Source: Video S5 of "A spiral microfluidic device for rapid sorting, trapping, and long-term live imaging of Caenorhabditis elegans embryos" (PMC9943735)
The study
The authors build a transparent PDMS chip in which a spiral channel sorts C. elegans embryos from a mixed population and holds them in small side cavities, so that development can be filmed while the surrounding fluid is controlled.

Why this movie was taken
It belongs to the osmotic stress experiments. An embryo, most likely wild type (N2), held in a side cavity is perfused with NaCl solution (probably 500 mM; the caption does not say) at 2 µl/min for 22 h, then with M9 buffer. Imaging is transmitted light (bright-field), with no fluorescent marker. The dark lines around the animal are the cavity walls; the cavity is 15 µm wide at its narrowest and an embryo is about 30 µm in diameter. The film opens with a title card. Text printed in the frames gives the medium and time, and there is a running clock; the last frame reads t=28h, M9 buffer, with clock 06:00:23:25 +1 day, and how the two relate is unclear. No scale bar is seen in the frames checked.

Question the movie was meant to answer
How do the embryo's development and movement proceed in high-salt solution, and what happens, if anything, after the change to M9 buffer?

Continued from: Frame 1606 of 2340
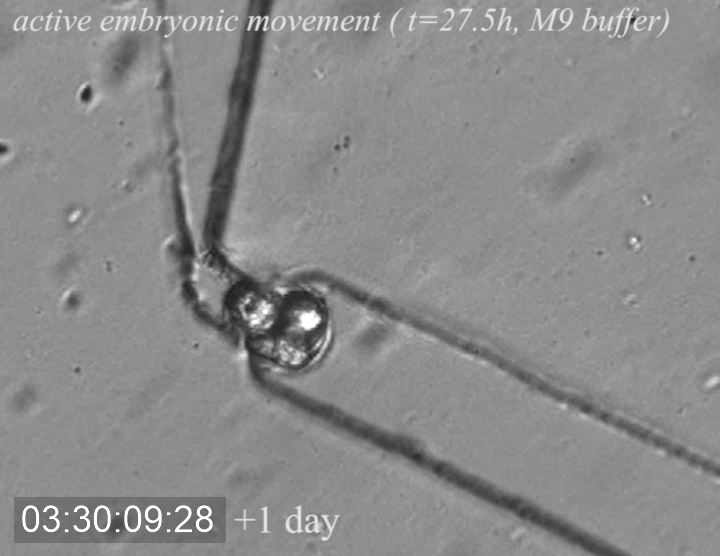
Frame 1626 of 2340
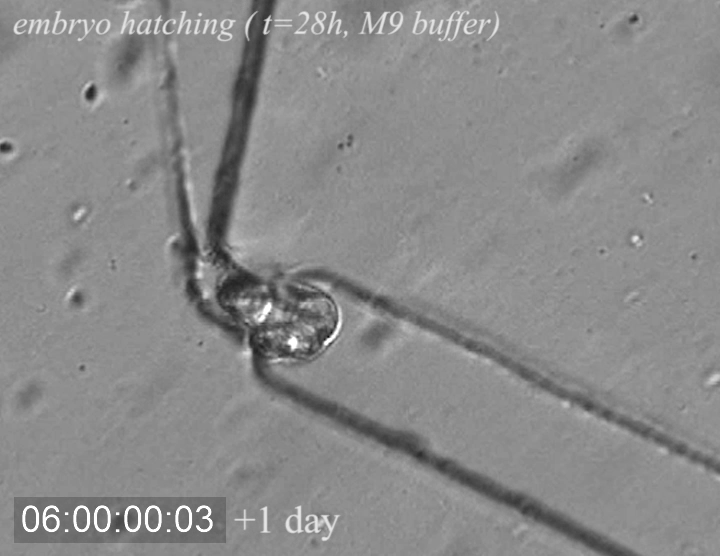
The embryo has reached its hatching stage, according to the label, but its body is still coiled behind a smooth, thin edge, probably the shell, on the cavity side. No part of it is clearly outside, although the fold pressed into the neck has no traceable shell edge around it, so an opening there cannot be excluded. In the half second or so before the recording gap, its lower loop still shifts slightly. Across the gap, the tight bright profiles give way to broader, granular folds, and the body bulges a little farther into the cavity. Muscle probably refolded the body, though a tilt of the egg or changed focus could contribute.

In other embryos, the secreted protease HCH-1 helps break down the eggshell, so the moving larva can push through. Here the rounder, fuller edge could be a softened shell yielding to that push, or simply the egg lying flatter again. If it hatches, enzyme release and movement must have survived the salt arrest. The clock advances 2.5 h but the label only 0.5 h; by the clock, recovery has lasted about 8 h, not 6 h.

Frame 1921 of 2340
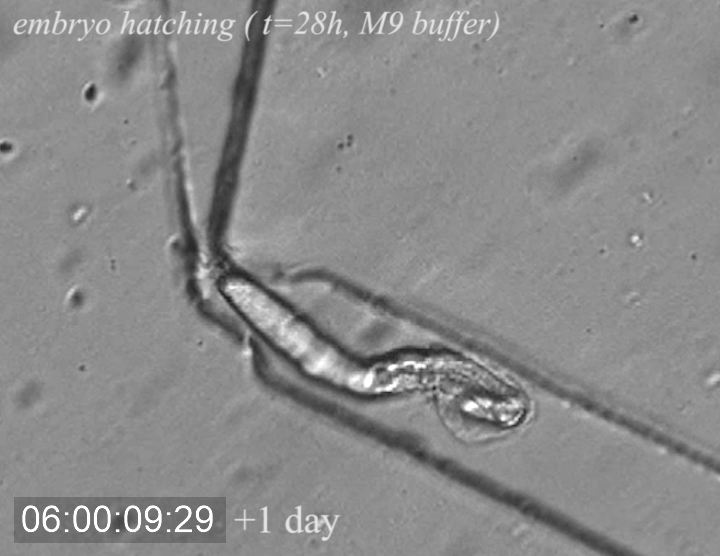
The embryo hatches, so the salt arrest was fully reversible: within about 10 s by the clock, roughly half the larva comes out of its shell. Within the first second a body fold surges into the neck, where it stays while the other loops shift. Between about 3 and 5 s the coil pays out: a smooth, straight stretch of body lies free beside the neck, and the still-coiled rear, inside the shell, is pushed into the cavity. The opening was therefore at the neck end, not at the cavity-facing edge whose bulge I considered earlier.

The leading half is probably the head and pharynx. It is smooth and ends at an oval body that could be the pharynx's terminal bulb; behind that, rows of granules flank a central line, as intestine flanks its lumen, and the other end is a thin, bright rod, probably the tail. As the coil straightens, the head probably braces against the neck and drives the shell backward, perhaps helped by flow. Around 8 s the freed part bends deeply into an S, then straightens again, so body-wall muscle is clearly working. The thin, crumpled shell still holds the folded tail, which fits a wall softened by protease and then torn by force.

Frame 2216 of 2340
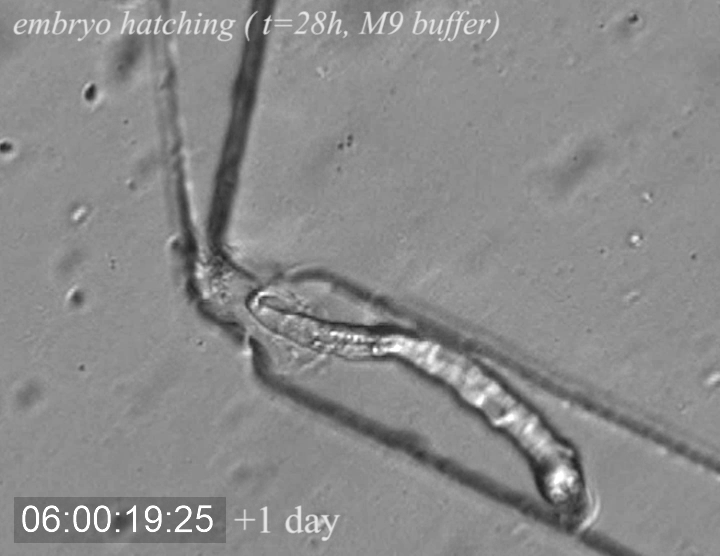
The larva turns itself round and almost frees itself from the shell, so recovery from salt now includes powerful, whole-body movement. Over about 10 s by the clock, the leading half first pushes into the neck, then draws back within a second or two as the body folds into a compact bundle. The bundle opens into a U, and the larva straightens into the cavity with its smooth half leading. If that half is the head, as I guessed, the animal has reversed end for end.

Body-wall muscle probably drives this, shortening one side while the other relaxes. Fluid pressure inside the elastic cuticle turns those contractions into bending and straightening. The long, firm body therefore argues against lasting water loss.

Crumpled shell remnants now lie near the neck, around or beside the narrower, granular end, probably the tail, which may still be caught. Their return toward the neck suggests that flow alone did not move the shell earlier.

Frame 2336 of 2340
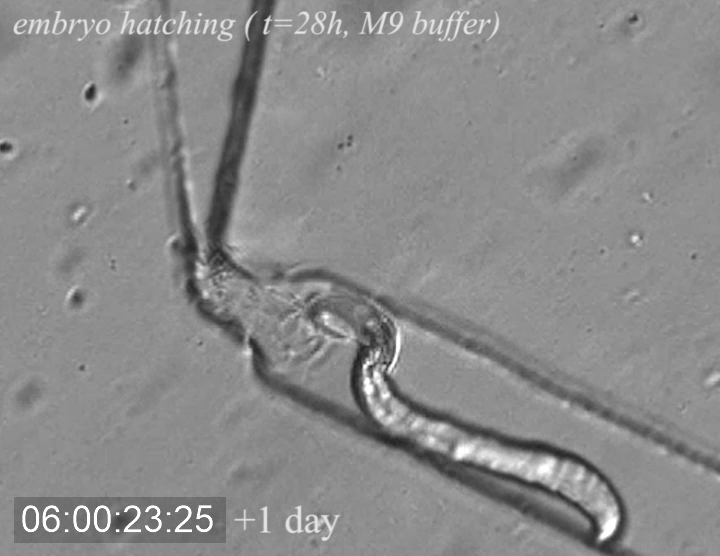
The larva is now fully hatched: over about 4 s by the clock, its tail pulls free and both ends swing in the cavity while the crumpled shell stays behind at the neck. The body bends into an S as the rear half pushes back into the neck. The tail then slips out of the shell, and by about 3.5 s the larva has doubled over with its head beside its tail. The rear half then returns toward the neck while the head stays in the cavity. Motor neurons probably drive this by contracting muscle on one side while relaxing the other, with internal pressure restoring the body's length.

Free of the shell, the rear end shows itself as a narrow, tapering strand, which is probably the tail. The end that has pointed into the cavity since the turn is broader and smooth, with a fine central line that is probably the lumen of the pharynx. The granules, probably intestine, lie in the tail half. This strengthens the earlier reading: the larva left head first, turned end for end, and freed its tail last.

For this animal, the salt arrest was reversible through hatching and vigorous movement; later growth and fertility remain untested.

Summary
A *C. elegans* embryo builds its body from yolk inside a shell and permeability barrier that restrict water loss. In 500 mM NaCl, this embryo went from gastrula (0 h) to bean (2.17 h), comma (2.5 h) and two-fold (about 4.3 h), so coordinated cell behaviour continued and the epidermis probably generated elongating force. By 9 h it was labelled three-fold and moved clearly, which fits working muscle attached to epidermis. At 22 h it was still unhatched, coiled and nearly still after one brief, probable contraction.

In M9, probable water re-entry allowed activity to resume. The label reports pharyngeal pumping 4.5 h later, although the pumping itself was not resolved. Body movement came in bouts with rests, then was nearly continuous at 27.5 h. At 28 h by the label, or 30 h by the clock, the larva left its shell through the neck end, probably head first, turned end for end in the cavity and freed its tail last, showing that motor control and body pressure were working. Shell-softening enzymes probably helped its muscle open the shell, but they were not observed.

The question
The movie partly answers the question. For this embryo, high salt permitted shape development through the three-fold stage (frames 301–641) but was followed by failure to hatch and little movement by 22 h (646–821). In M9, movement increased (826–1606) and the larva hatched (1626–2336), so the arrest was reversible. An untreated embryo in a companion recording of the same study went from gastrula to free larva within 10.7 h, so the failure to hatch by 22 h is a real block. The quiet at 22 h is weaker evidence, because untreated late embryos also pause rhythmically before hatching (PMC9448323). The evidence is one treated animal, filmed in short clips with long gaps, and one untreated embryo whose starting age may differ. It cannot show when arrest began, whether earlier steps were slowed, or whether M9 caused recovery rather than elapsed time, although timing favours M9. Pumping rests on the label, and the hatching time is uncertain by 2 h.

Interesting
First, salt spared body shaping but blocked a late step inside the shell. In other work, 500 mM NaCl arrested animals just after hatching, immobile and with insulin-like signalling turned down (PMC6279808); here the stop came earlier. The same regulated arrest could have begun before hatching, or the barrier may weaken late, or activity may demand more energy. The late block is clear here; the cause is a guess. Salt pulses at defined stages, with dye-entry and volume measurements and a test of *daf-16* mutants, would separate these.

Second, recovery took hours, although dilution of the surrounding fluid should act sooner. The delay may reflect resumed development, gene expression or osmolyte adjustment rather than water re-entry alone. I am moderately sure of the delay, because the first hours in M9 were not shown. Continuous filming after the switch, with calcium imaging and a glycerol-synthesis (*gpdh-1*) reporter, would help.

Third, the larva emerged at the confined neck end and left a thin, crumpled shell. Bracing the head there may have aided hatching once proteases softened the shell. I am fairly sure of the exit site and of the head leading, but unsure of the mechanism. Varying cavity shape and flow, comparing *hch-1* mutants and measuring shell stiffness would separate force from enzyme action.

